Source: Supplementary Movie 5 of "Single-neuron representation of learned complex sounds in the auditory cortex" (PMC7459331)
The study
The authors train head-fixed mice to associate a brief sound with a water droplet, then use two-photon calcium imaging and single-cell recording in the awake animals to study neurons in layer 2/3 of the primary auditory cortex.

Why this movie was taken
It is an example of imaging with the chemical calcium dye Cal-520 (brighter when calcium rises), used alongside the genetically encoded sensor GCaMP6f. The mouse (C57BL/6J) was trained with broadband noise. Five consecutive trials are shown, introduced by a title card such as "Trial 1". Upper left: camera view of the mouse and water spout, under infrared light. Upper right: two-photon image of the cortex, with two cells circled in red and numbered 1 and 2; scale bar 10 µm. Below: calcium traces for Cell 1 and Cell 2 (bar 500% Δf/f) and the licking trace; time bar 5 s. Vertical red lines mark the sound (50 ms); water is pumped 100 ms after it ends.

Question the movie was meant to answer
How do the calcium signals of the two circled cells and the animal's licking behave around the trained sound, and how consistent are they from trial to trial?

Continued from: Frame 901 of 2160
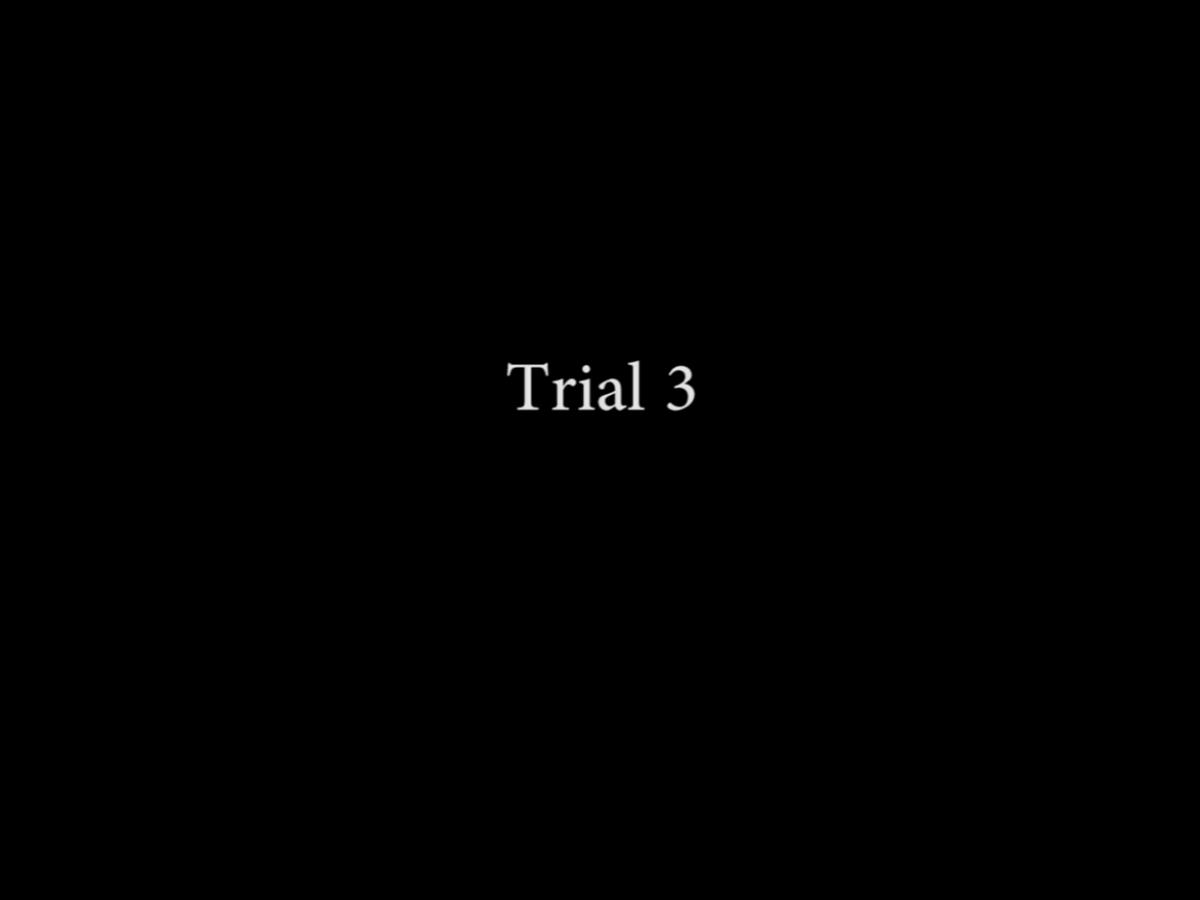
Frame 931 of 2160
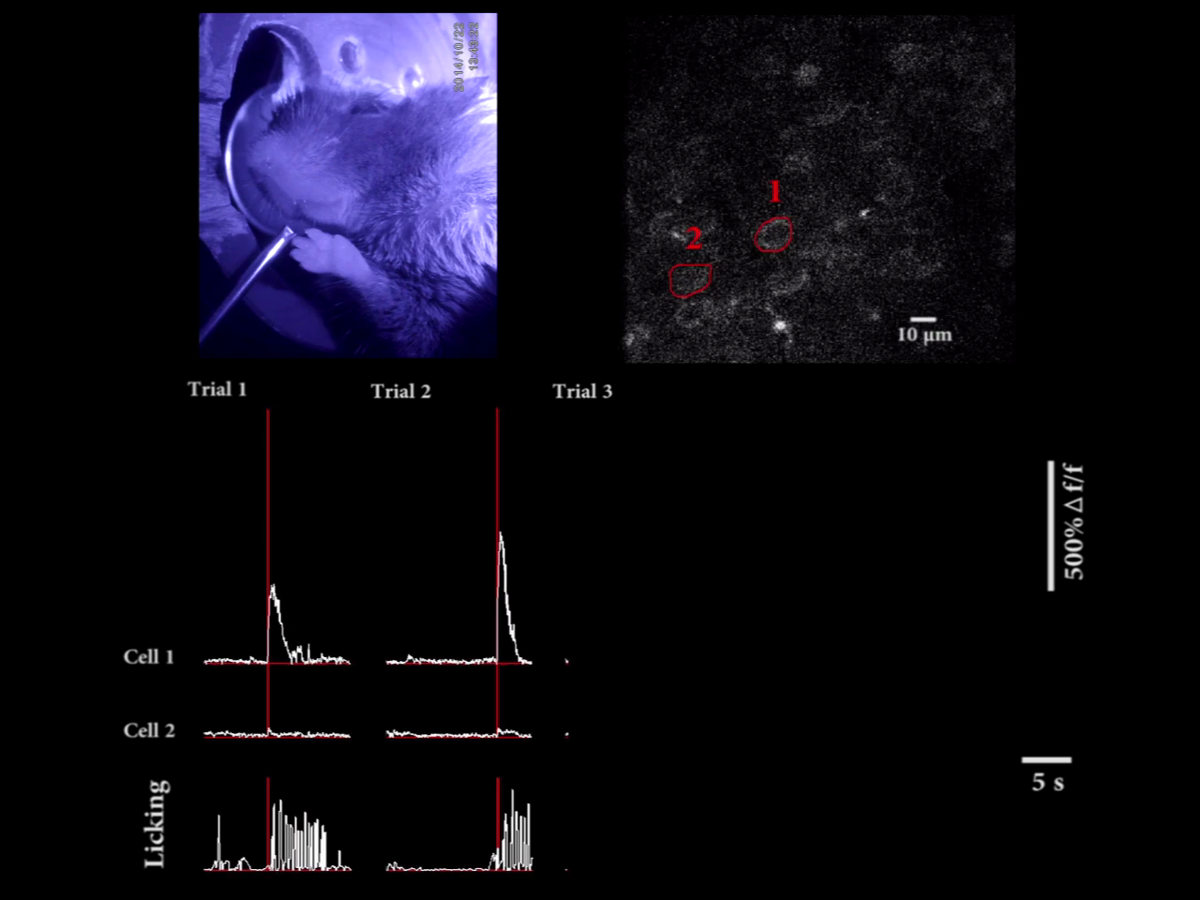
Trial 3 begins with both neurons back at rest and the mouse waiting again, so neither Cell 1's large Trial 2 response nor the licking has carried over. Cell 1 is about as dim as the surrounding neuropil, with at most a faint rim, and the first fraction of a second of its trace lies at baseline. Its calcium has been cleared, and any surge now will reflect new spiking. Cell 2 is similarly dim. A small, bright uncircled profile below Cell 1 could be an active process or simply dense dye; one frame cannot say.

The mouse was still licking when Trial 2 ended, but its tongue is now in and the lick trace is flat, so that bout stopped between recordings. Its forepaw is raised against the spout tip, as it was before the Trial 2 reward, probably a waiting posture. With Cell 1 dark, holding the paw there is evidently not enough to drive it. No sound has been marked yet, so reliability remains untested in this trial.

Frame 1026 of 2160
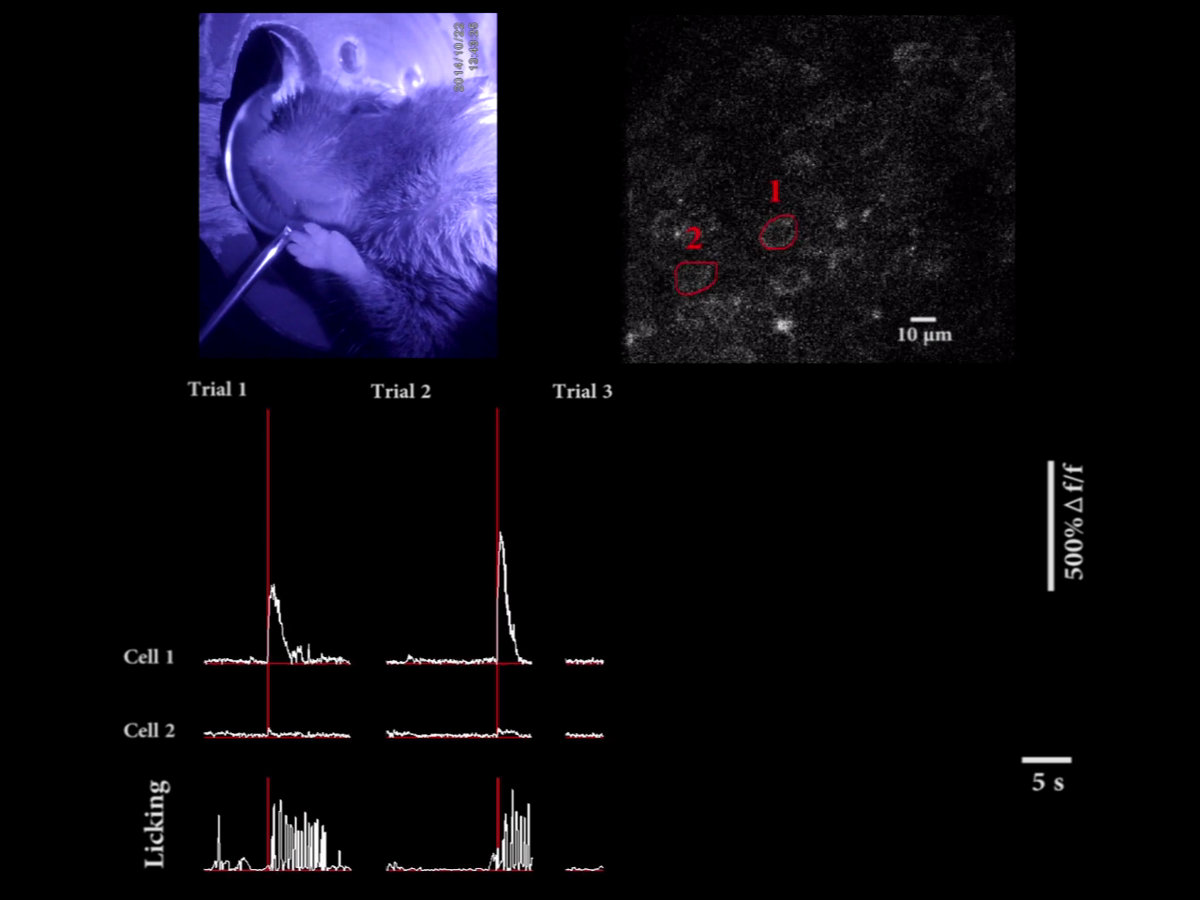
The circuit stays at its quiet resting state as the mouse waits for the Trial 3 noise. Over roughly 3.4 s without sound, Cell 1 and Cell 2 show only baseline flicker, so there is no sign of burst firing; an isolated spike could still be lost in the noise. The mouse keeps its paw on the spout and its tongue in, with only faint ripples in the lick trace. Several seconds of this posture with Cell 1 silent strengthen the view that paw contact or waiting alone does not drive it.

The tissue drifts by about 2 µm, and the cell outlines move with it, yet neither trace shows a transient. Small sideways movement therefore seems unlikely to create signals as large as Cell 1's surges, although movement in depth is not tested. The bright profile below Cell 1 persists throughout, which favours dense dye or steadily high calcium over a brief burst of activity.

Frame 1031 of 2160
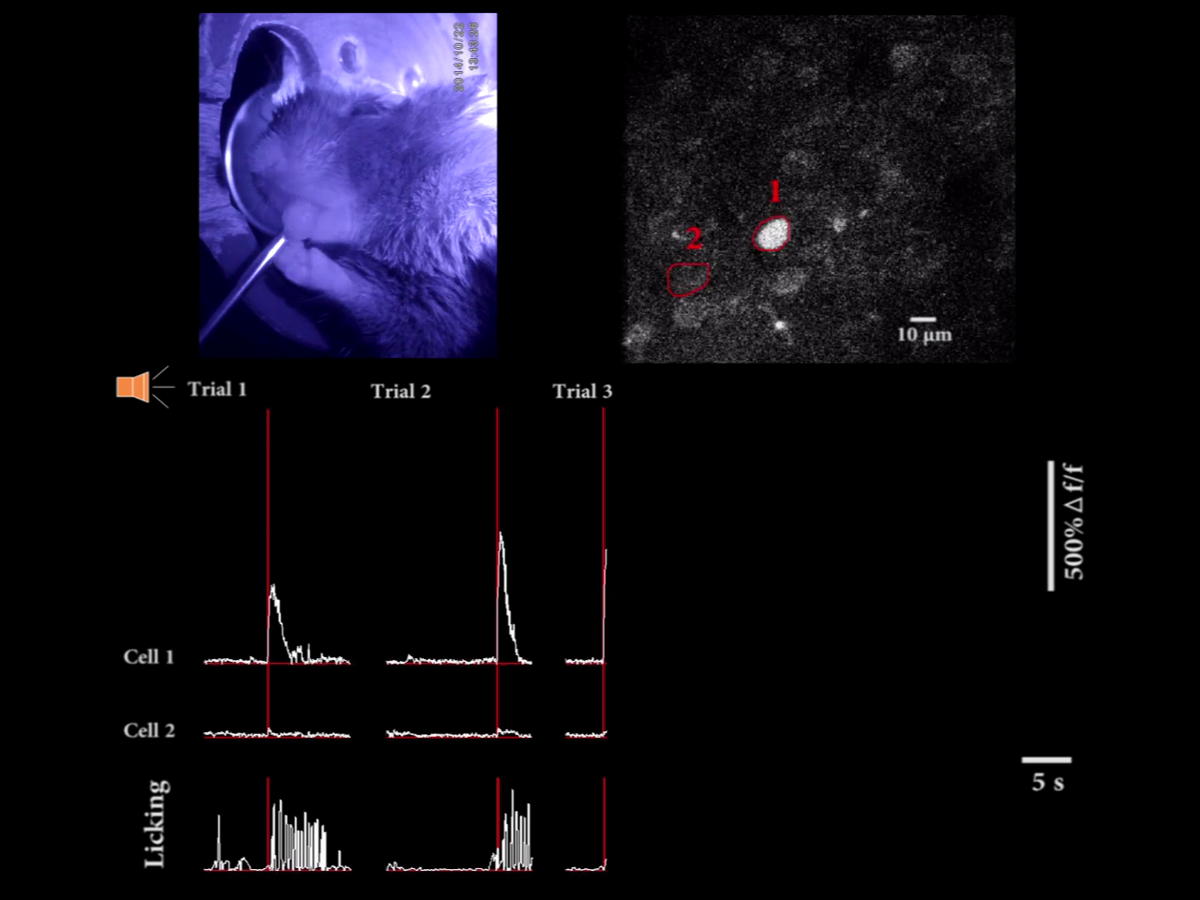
Cell 1 responds to the learned noise for the third time in three trials, and this time it clearly leads both the movement and the expected water. Its Cal-520 signal passes half of its present height within about a tenth of a second of the sound, while the mouse holds its paw still on the spout, the lick trace is flat and the tissue has not shifted. Water should arrive 150 ms after sound onset, so if the video and traces are well aligned, reward cannot have started this burst. That partly resolves the overlap I left open earlier: sound, or the expectation it triggers, begins the response, though reward could still prolong it.

Cell 1 has reached about 430% Δf/f as the mouse brings its mouth to the spout and the lick trace just lifts. The noise came after only about 3.4 s, further weakening a timing account. The neuropil brightens again over the whole field, and two uncircled cells, one beside Cell 1 and one at the field's edge, brighten well above it in the first moments, before the tissue moves. The noise therefore probably recruits a few other cells on this trial. Cell 2 rises no more than the neuropil around it.

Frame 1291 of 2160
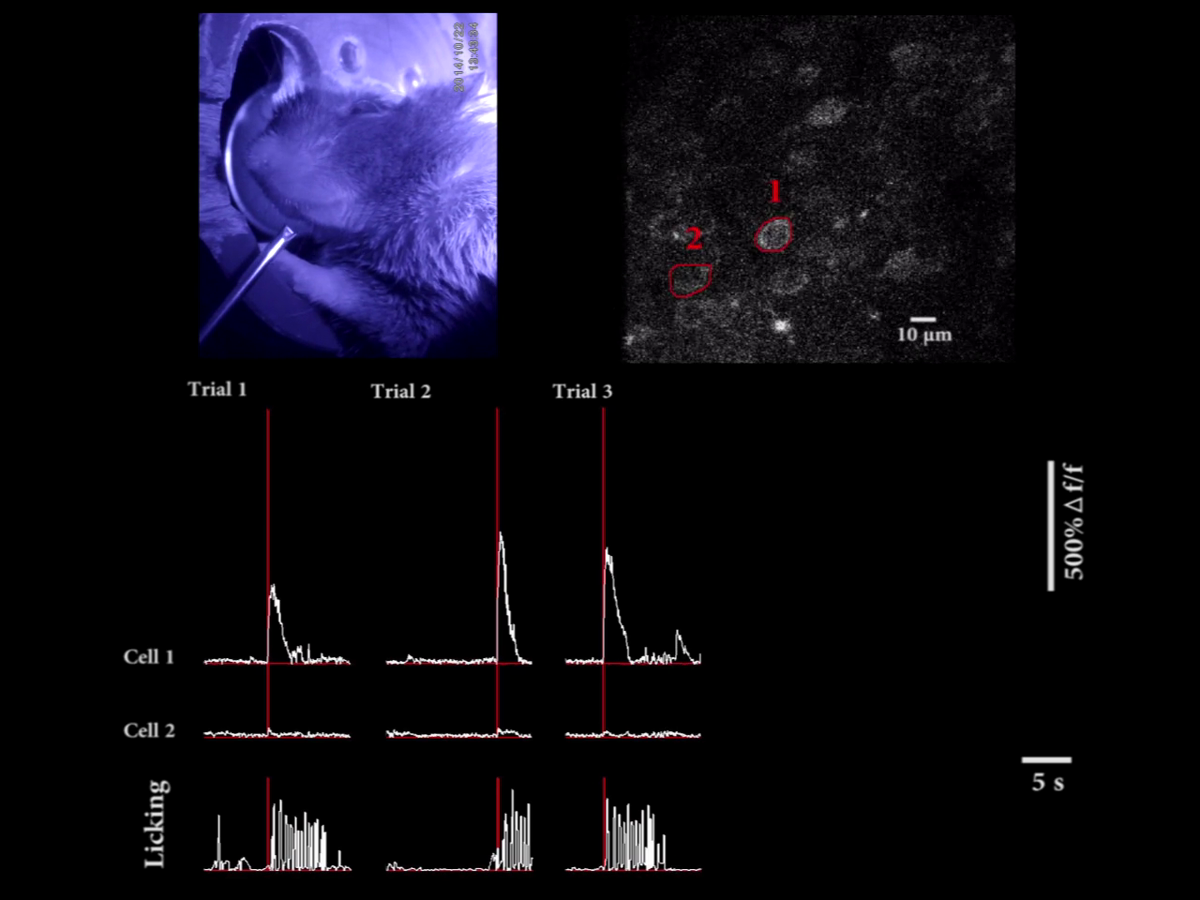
Cell 1 completes a third strong response to the noise, peaking near 440% Δf/f, while Cell 2 again shows only the small rise shared with its surroundings. The mouse's first full lick comes about 0.3 s after the sound, much earlier than in Trial 2, yet Cell 1's rise remains locked to the noise. The bout lasts about 6 s. Cell 1 has lost about three quarters of its peak by 2.4 s; then the tissue shifts, Cell 1 all but disappears and different profiles show, so neither the end of the decay nor the cell's activity during the rest of the licking can be read.

Cell 1 then shows a new event: a jump to about 115–130% Δf/f more than 7 s after the sound, over a second after the last large lick, fading within about 1.5 s. The tissue had already returned to its usual plane, with Cell 1 dim, before the jump, so this is activity and not refocusing. The uncircled neighbour just below brightens abruptly with it, and the neuropil lifts slightly. Neither sound nor licking explains the event; the two cells were probably drawn into the same spontaneous bout of local network activity.

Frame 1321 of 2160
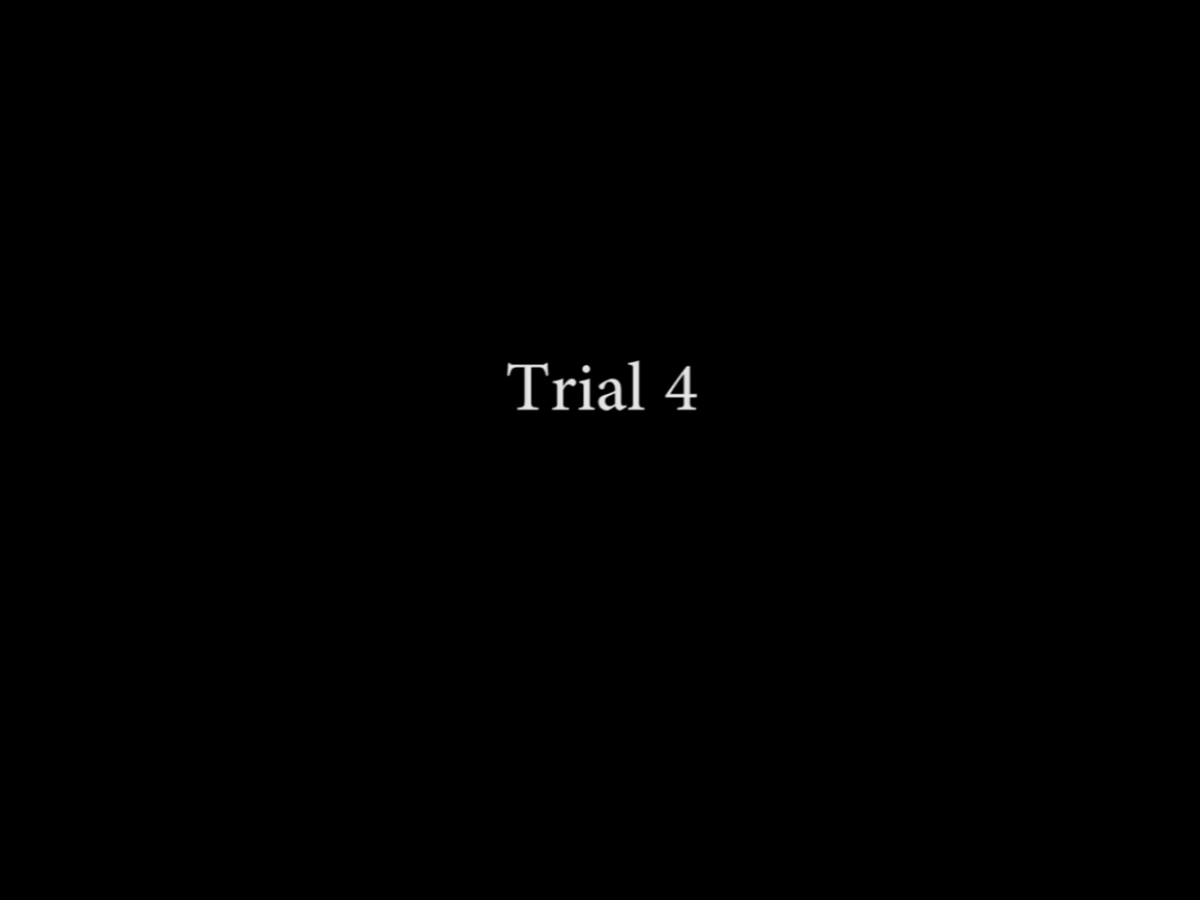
Before the Trial 4 card hides the preparation, Cell 1 ends Trial 3 with a second, weaker uncued rise of only a few tens of percent Δf/f, fading over about the last second. Cell 1 does not act alone: an uncircled neuron some 50 µm away brightens abruptly just before it and grows to several times its resting brightness, with the familiar landmarks still in plane. The neuropil lifts a little too. This was probably another spontaneous bout of local network activity, in which Cell 1 took a small part.

The rise is already under way while the mouse is still and the licking trace is flat; only then does the mouse bring its paw back to the spout and the trace deflect to near the height of cued licks. Some of that deflection may be paw contact rather than tongue. Cell 1 dims through this movement, so oral or paw movement without the noise does not reproduce the 300–500% response. Cell 2 remains flat.

Three out of three strong responses, beside weak uncued events, suggest that the noise recruits Cell 1 preferentially but not exclusively. Trial 4 tests that again.

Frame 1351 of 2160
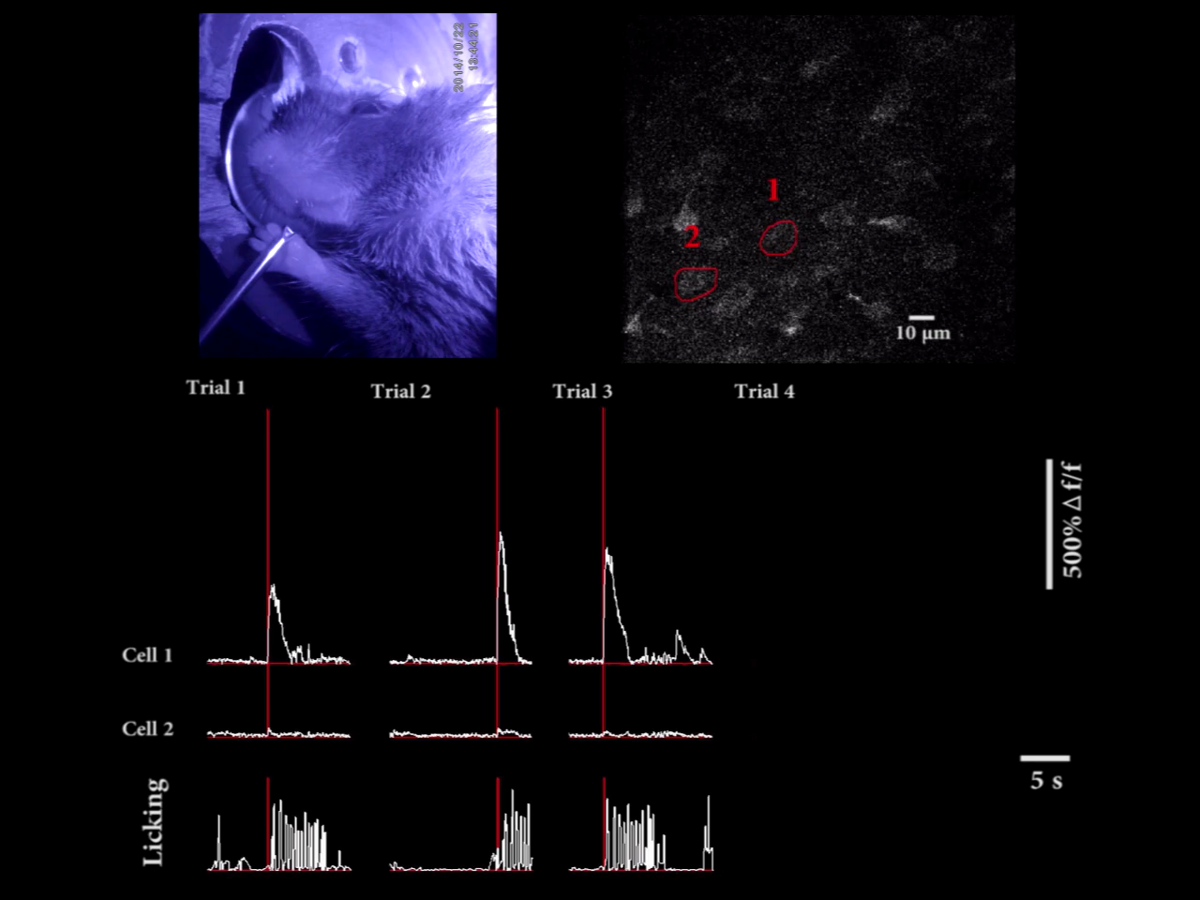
Trial 4 opens with the mouse settled, its paw on the spout tip, mouth clear of it and no tongue showing, much as it waited before the Trial 3 noise. No new trace or sound mark has been drawn, so reliability is still untested here.

Cell 1 is dim inside its outline, fainter than it usually is at rest, and the profiles around it are those that appeared while the mouse was licking in Trial 3. The tissue therefore sits somewhat off Cell 1's usual plane, and whether calcium from its late Trial 3 events has been cleared cannot be judged from this view.

Cell 2 is visible at about its usual brightness, so it holds dye and is less affected by the shift. Its near-silence therefore more likely reflects few spikes than missing dye, though a higher resting signal would also shrink its Δf/f somewhat. The bright profile below Cell 1 is weaker but still there, again favouring dense dye or steadily high calcium over a transient response.

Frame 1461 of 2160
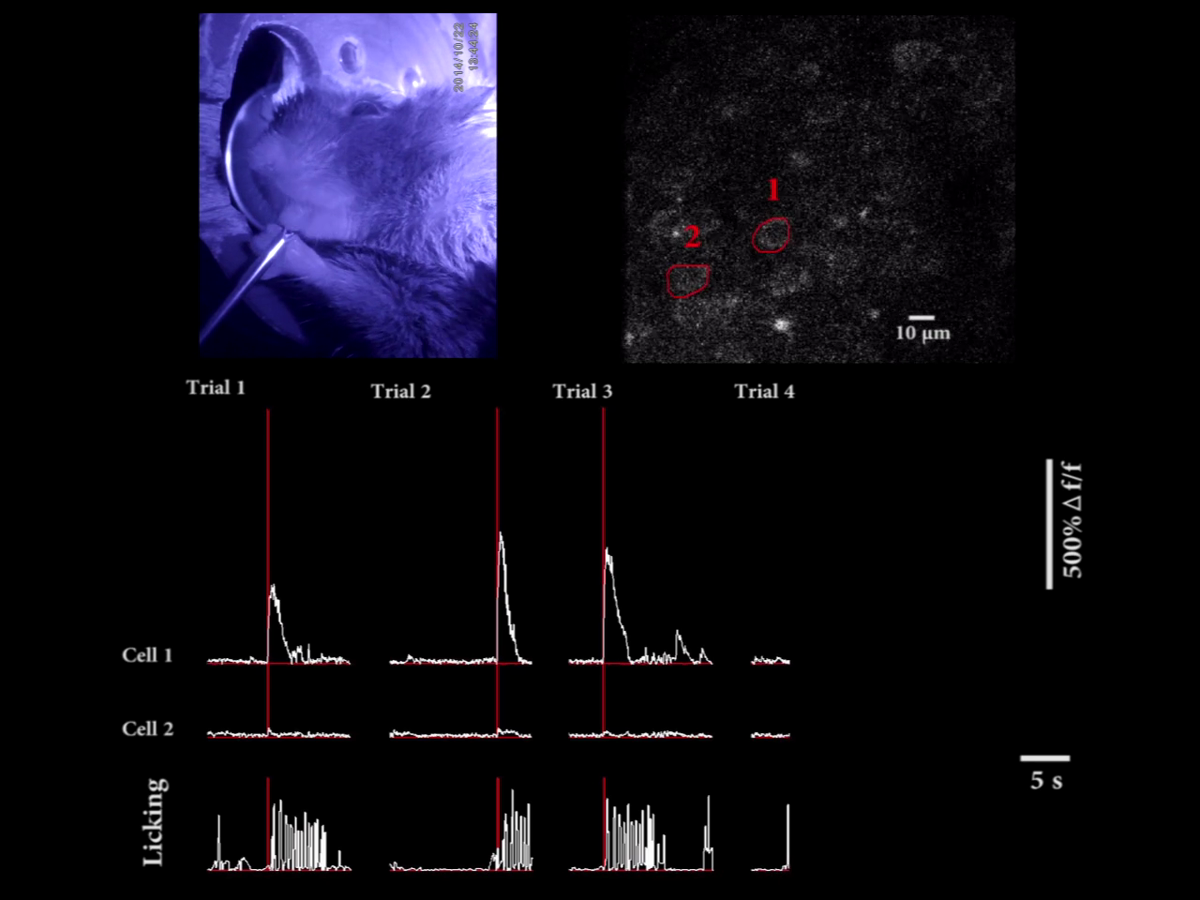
The mouse now approaches the spout without the noise, and neither cell surges. For almost 4 s it waits with its paw on the spout and a flat lick trace. It then lowers its mouth onto the tip and the trace jumps to about the height of a cued lick, with no sound marked. The cause is probably spontaneous checking for water, or anticipation. Unlike the late Trial 3 deflection, the paw has stayed in place, so mouth or tongue contact is the likelier source.

Cell 1 shows only baseline ripple through the wait and the start of this movement, supporting a response to the noise rather than to preparing to lick. The test is a fair one: the tissue was off plane at the start of the wait but drifted back, and Cell 1 is again visible as a faint ring among its usual landmarks when the mouth moves. The lick has only just begun, however. Early in the wait an uncircled cell beside Cell 1 doubled in brightness within a fraction of a second while its neighbours stayed the same, then faded over about a second, so it probably fired spontaneously. Cell 2 remains flat.

